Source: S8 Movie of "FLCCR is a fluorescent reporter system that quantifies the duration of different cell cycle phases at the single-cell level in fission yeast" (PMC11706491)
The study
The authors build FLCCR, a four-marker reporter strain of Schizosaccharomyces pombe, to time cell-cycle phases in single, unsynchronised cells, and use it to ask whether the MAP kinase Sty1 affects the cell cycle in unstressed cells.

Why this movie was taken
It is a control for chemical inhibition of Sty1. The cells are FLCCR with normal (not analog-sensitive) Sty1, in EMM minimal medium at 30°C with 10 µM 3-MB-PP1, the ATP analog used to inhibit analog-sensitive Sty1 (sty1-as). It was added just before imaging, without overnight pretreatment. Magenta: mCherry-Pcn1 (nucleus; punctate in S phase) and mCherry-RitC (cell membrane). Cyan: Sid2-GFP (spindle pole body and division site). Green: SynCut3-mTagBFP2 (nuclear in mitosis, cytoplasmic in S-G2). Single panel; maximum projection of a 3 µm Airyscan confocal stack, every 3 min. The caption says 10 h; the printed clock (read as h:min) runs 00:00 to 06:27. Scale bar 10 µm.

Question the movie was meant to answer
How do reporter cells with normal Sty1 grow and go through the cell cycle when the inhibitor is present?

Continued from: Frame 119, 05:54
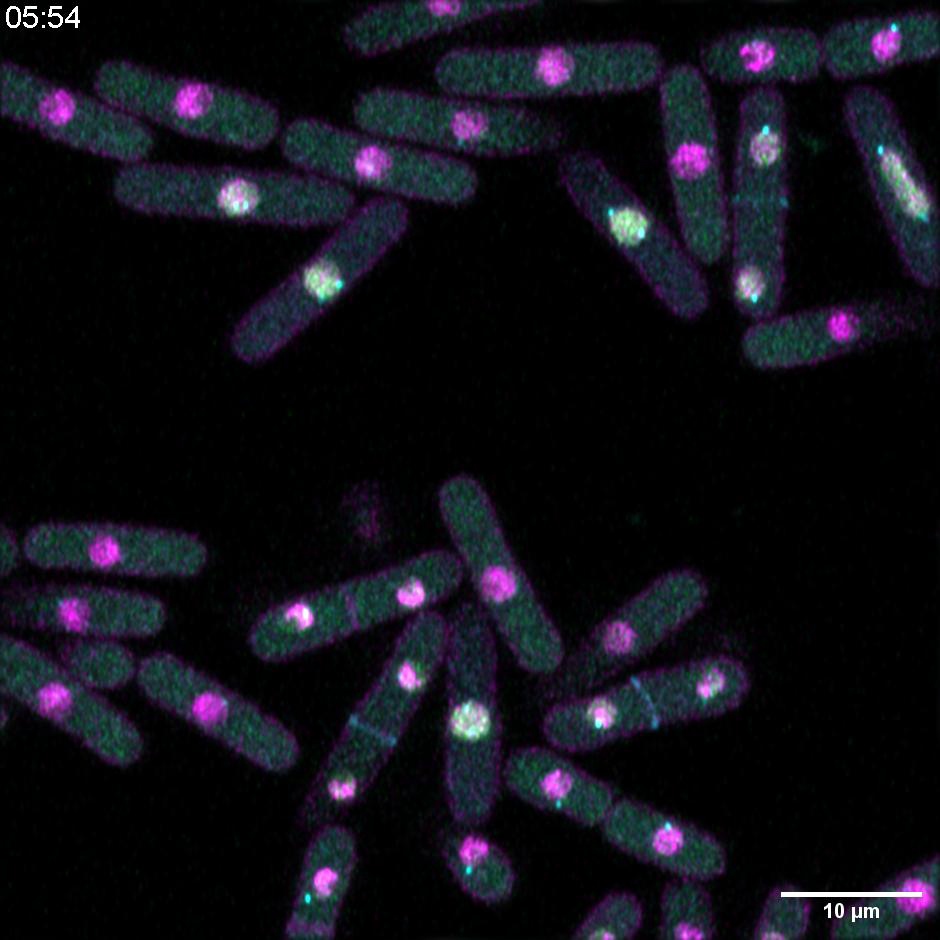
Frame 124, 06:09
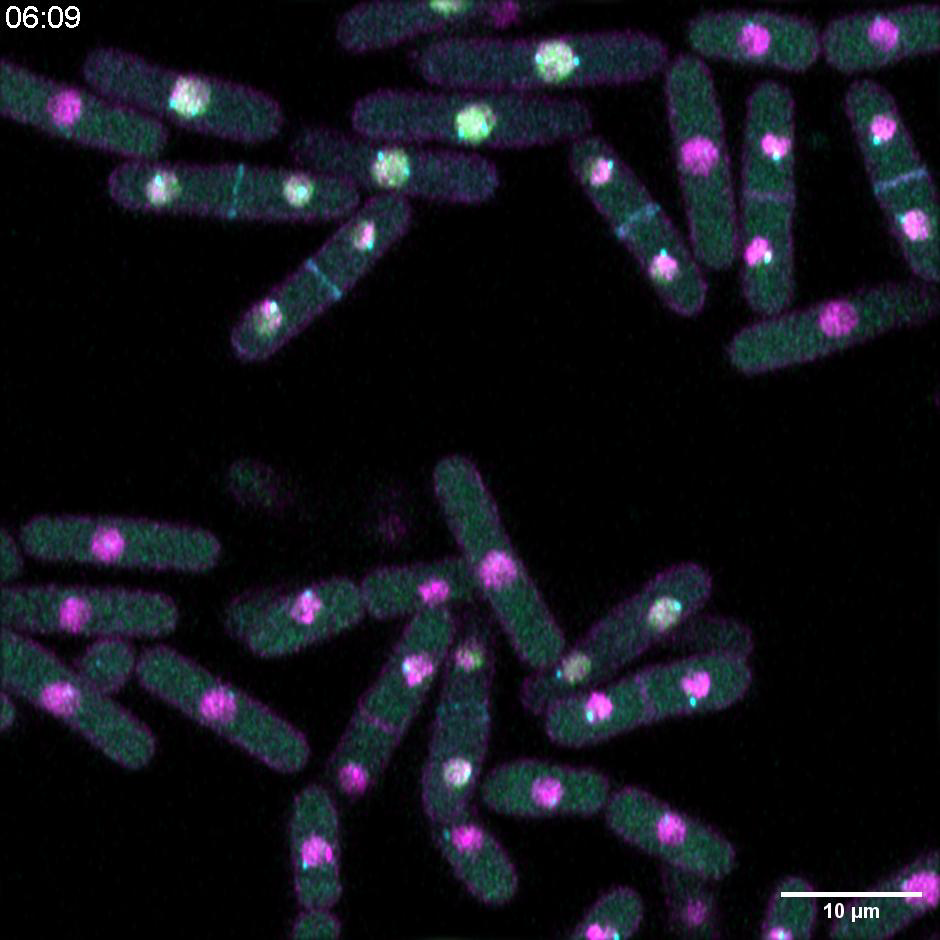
With the drug present for just over six hours, normal Sty1 cells still pass G2-M and complete mitosis: all five cells that had just entered complete anaphase. The right-edge cell has a Sid2 band by 06:00, and the upper-right diagonal cell and the lower two of the upper-left group follow by 06:09. The central upright cell shows only faint Sid2 at its middle, although its nuclei moved from about 5 to 8 µm apart between 06:03 and 06:06, probably by anaphase B.

Another wave follows. Five more cells in the upper-left group, including one at the top edge, move SynCut3 into the nucleus within about 6-9 minutes. Such local synchrony fits closely related cells of similar age. The four fully visible are about 15-18 µm long. The tilted lower-right cell imports by 05:57 and has two nuclei by 06:09.

The diagonal central cell, its right-hand neighbour and the upright upper cell lose their Sid2 bands, leaving RitC-marked partitions, while the horizontal central pair pinches apart.

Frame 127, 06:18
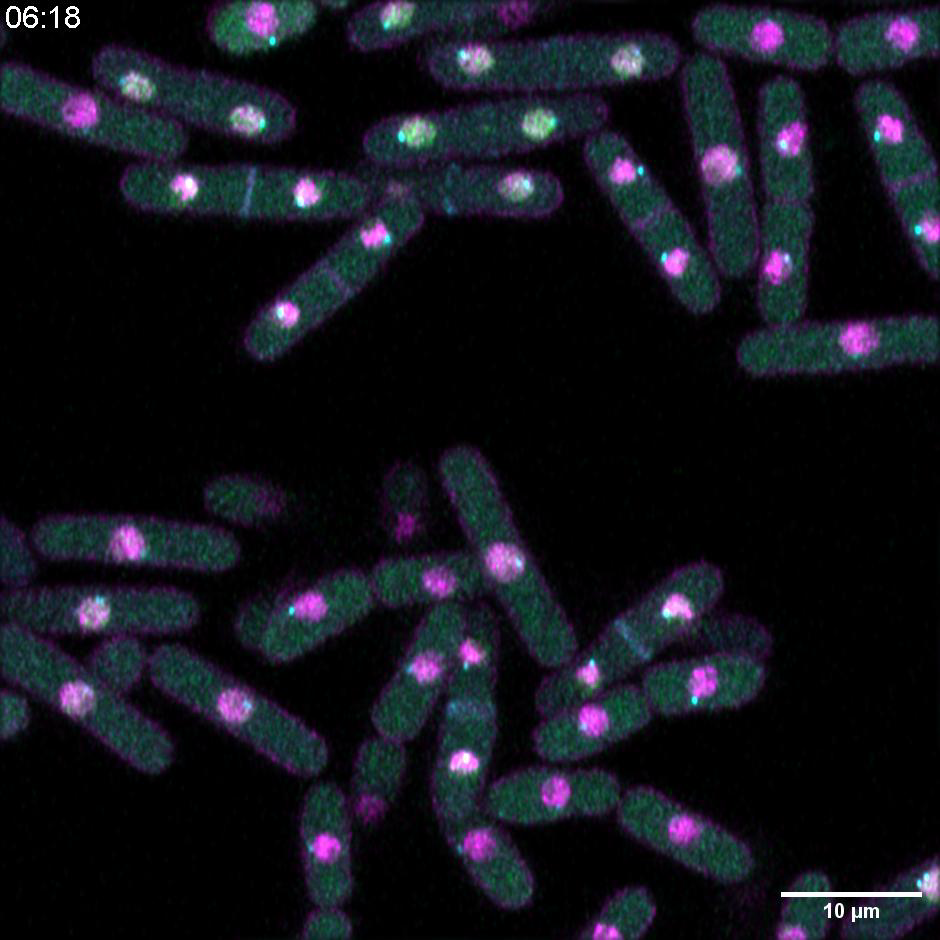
Another mitotic burst reaches anaphase with the inhibitor present. In the upper-left group, the four fully visible late entrants each separate their nuclei: the top long cell moves them from about 7 to 11 µm apart between 06:15 and 06:18, probably by anaphase B, while two neighbours go from one stretched nucleus to two over the same minutes. The fourth already has Sid2 at its middle.

More cells approach the same switch. By 06:18 nuclei pale with incoming SynCut3 in the long upright cell and, lower down, in the central diagonal cell and several left-hand cells. Most still have SynCut3-filled cytoplasm, so import is probably just beginning; the upright and central diagonal cells are about 16.5 and 18 µm long.

The tilted lower-right cell has a Sid2 band by 06:18, about 21 minutes after import. Older Sid2 bands give way to RitC-marked partitions, two lower pairs separate, and the upright pair pinches at its partition. Commitment through cell separation therefore shows no visible slowing.

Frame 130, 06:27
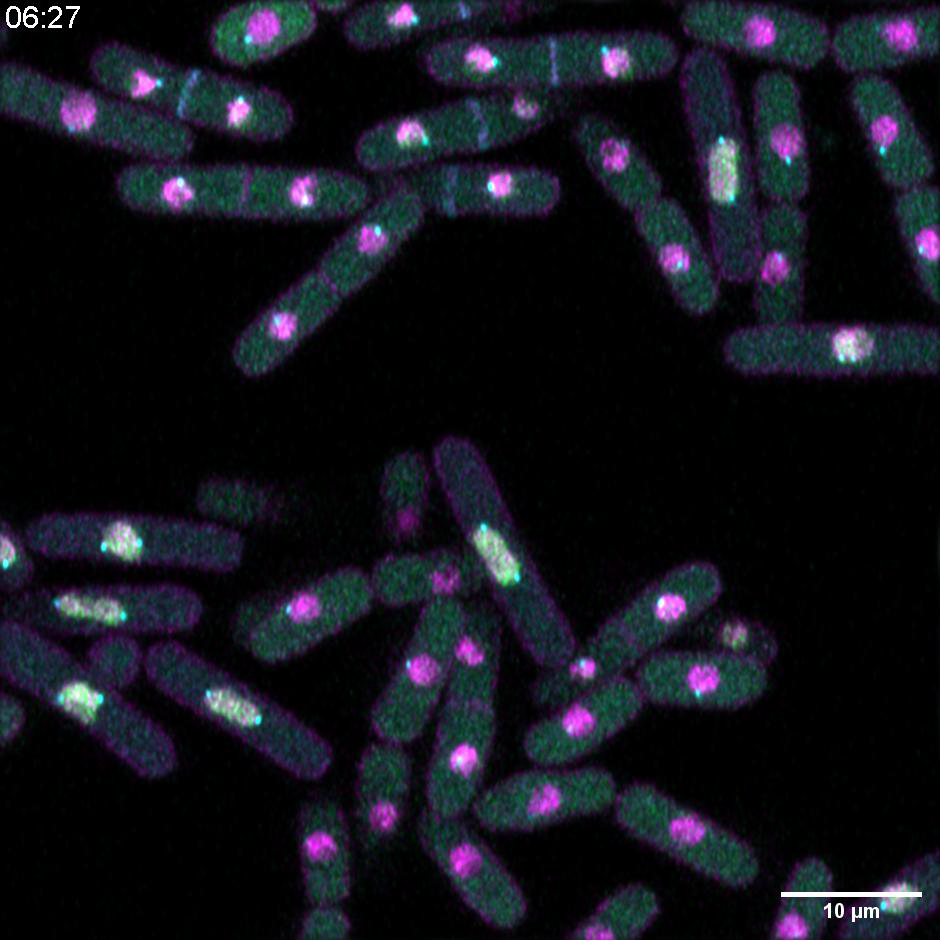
The last recorded interval carries the new wave from mitotic commitment towards anaphase, so cells with normal Sty1 show no visible block after almost six and a half hours with the inhibitor. The central diagonal cell, which was just importing SynCut3 at 06:18, has it strongly nuclear by 06:21, paired Sid2 poles by 06:24 and a stretched nucleus by 06:27. That is the same nine-minute approach seen earlier. The upright upper cell and two left-hand cells also stretch their nuclei, while two other left-hand cells still hold a compact nucleus between Sid2 poles. The horizontal right-edge cell imports SynCut3 only by 06:27.

All four late entrants in the upper-left group now have Sid2 bands, and SynCut3 returns to their cytoplasm, consistent with CDK inactivation. Older bands become RitC-marked partitions, and the upper-right pairs pinch apart.

The control therefore shows repeated growth, mitosis and division, but only an untreated comparison could exclude subtle timing effects.

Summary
Fission yeast cells grow at their tips, enter mitosis as CDK activity rises, and divide across the middle. In unsynchronised cells, SynCut3 leaves the cytoplasm for the nucleus, a move that needs CDK phosphorylation [PMC8248981]. Sid2 marks two poles, and the nucleus usually stretches 9-15 minutes after import becomes clear, though the first two new entrants take 18 minutes or more. Anaphase B then moves the nuclei about 8-11 µm apart. As SynCut3 drains back, consistent with falling CDK activity, Sid2 reaches the middle, usually 6-9 minutes after the nucleus stretches. It then leaves a RitC-marked partition, and the daughters later hinge or pinch apart.

The two cells clearly in mitosis at 00:00 finish by 00:51, while a third, already importing SynCut3, commits by 00:18. Entries recur to about 04:27, pause around 04:33-05:03, and return in clusters from about 05:06 to 06:27. Pcn1 is most uneven about 10-35 minutes after daughter nuclei form and smooth again by about 45 minutes, suggesting S phase overlapping septation and separation, then G2. Cells then lengthen until the next entry, the most variable step.

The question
Partly. With 3-MB-PP1 present, cells with normal Sty1 keep growing, entering mitosis, septating and separating, with no visible block. Once SynCut3 is strongly nuclear, the nucleus stretches within about 12 minutes early on and 6-9 minutes later, so mitosis does not slow with exposure. Cells are still entering at 06:27. The study's companion movie with only the solvent DMSO looks alike: clear import precedes stretching by about 12 minutes, and fully visible cells enter at roughly 13.5-18 µm.

The movies cannot exclude subtle effects, above all on G2 length or size at mitosis. This one has no comparison within it, cells drift or tilt, and few complete cycles can be followed. Recording starts just after drug addition, and the clock stops at 06:27 rather than the caption's 10 h.

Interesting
1. The first two cells to commit import SynCut3 slowly, one over at least 27 minutes and one over about 18, against a median of 9 minutes after about 03:15. CDK may rise hesitantly just after drug addition, handling or first light exposure. Confidence is low, since this is two cells. Film more cells across the moment of drug or solvent addition.

2. Cells enter mitosis at about 14-17 µm in the first three hours, 15-17.5 µm around 03:10-04:10, and 14.5-18 µm after 05:06. The spread favours variation over steady drift, and the solvent movie also has entries at 16-18 µm, though a modest upward shift remains possible. Light could contribute, since a sufficient cumulative dose slows yeast growth [PMC7718758]. Confidence is low to moderate, because tilt and small numbers matter. Measure division length over time with and without drug, at several light doses.

3. Neighbours enter mitosis within minutes of each other, as in the upper-left group by 06:09. Shared ancestry is the likeliest cause, and entries also cluster in the solvent movie, so the drug is not needed. Trace lineages and compare sisters with unrelated neighbours.

4. In the right-edge cell, the bright Sid2-marked pole swaps sides of its nucleus from 04:51. Cytoplasmic microtubules may be turning the nucleus after spindle disassembly. Confidence is low, since this is one cell at 3-minute sampling. Image tubulin and a nuclear landmark faster, with and without microtubule depolymerisation.

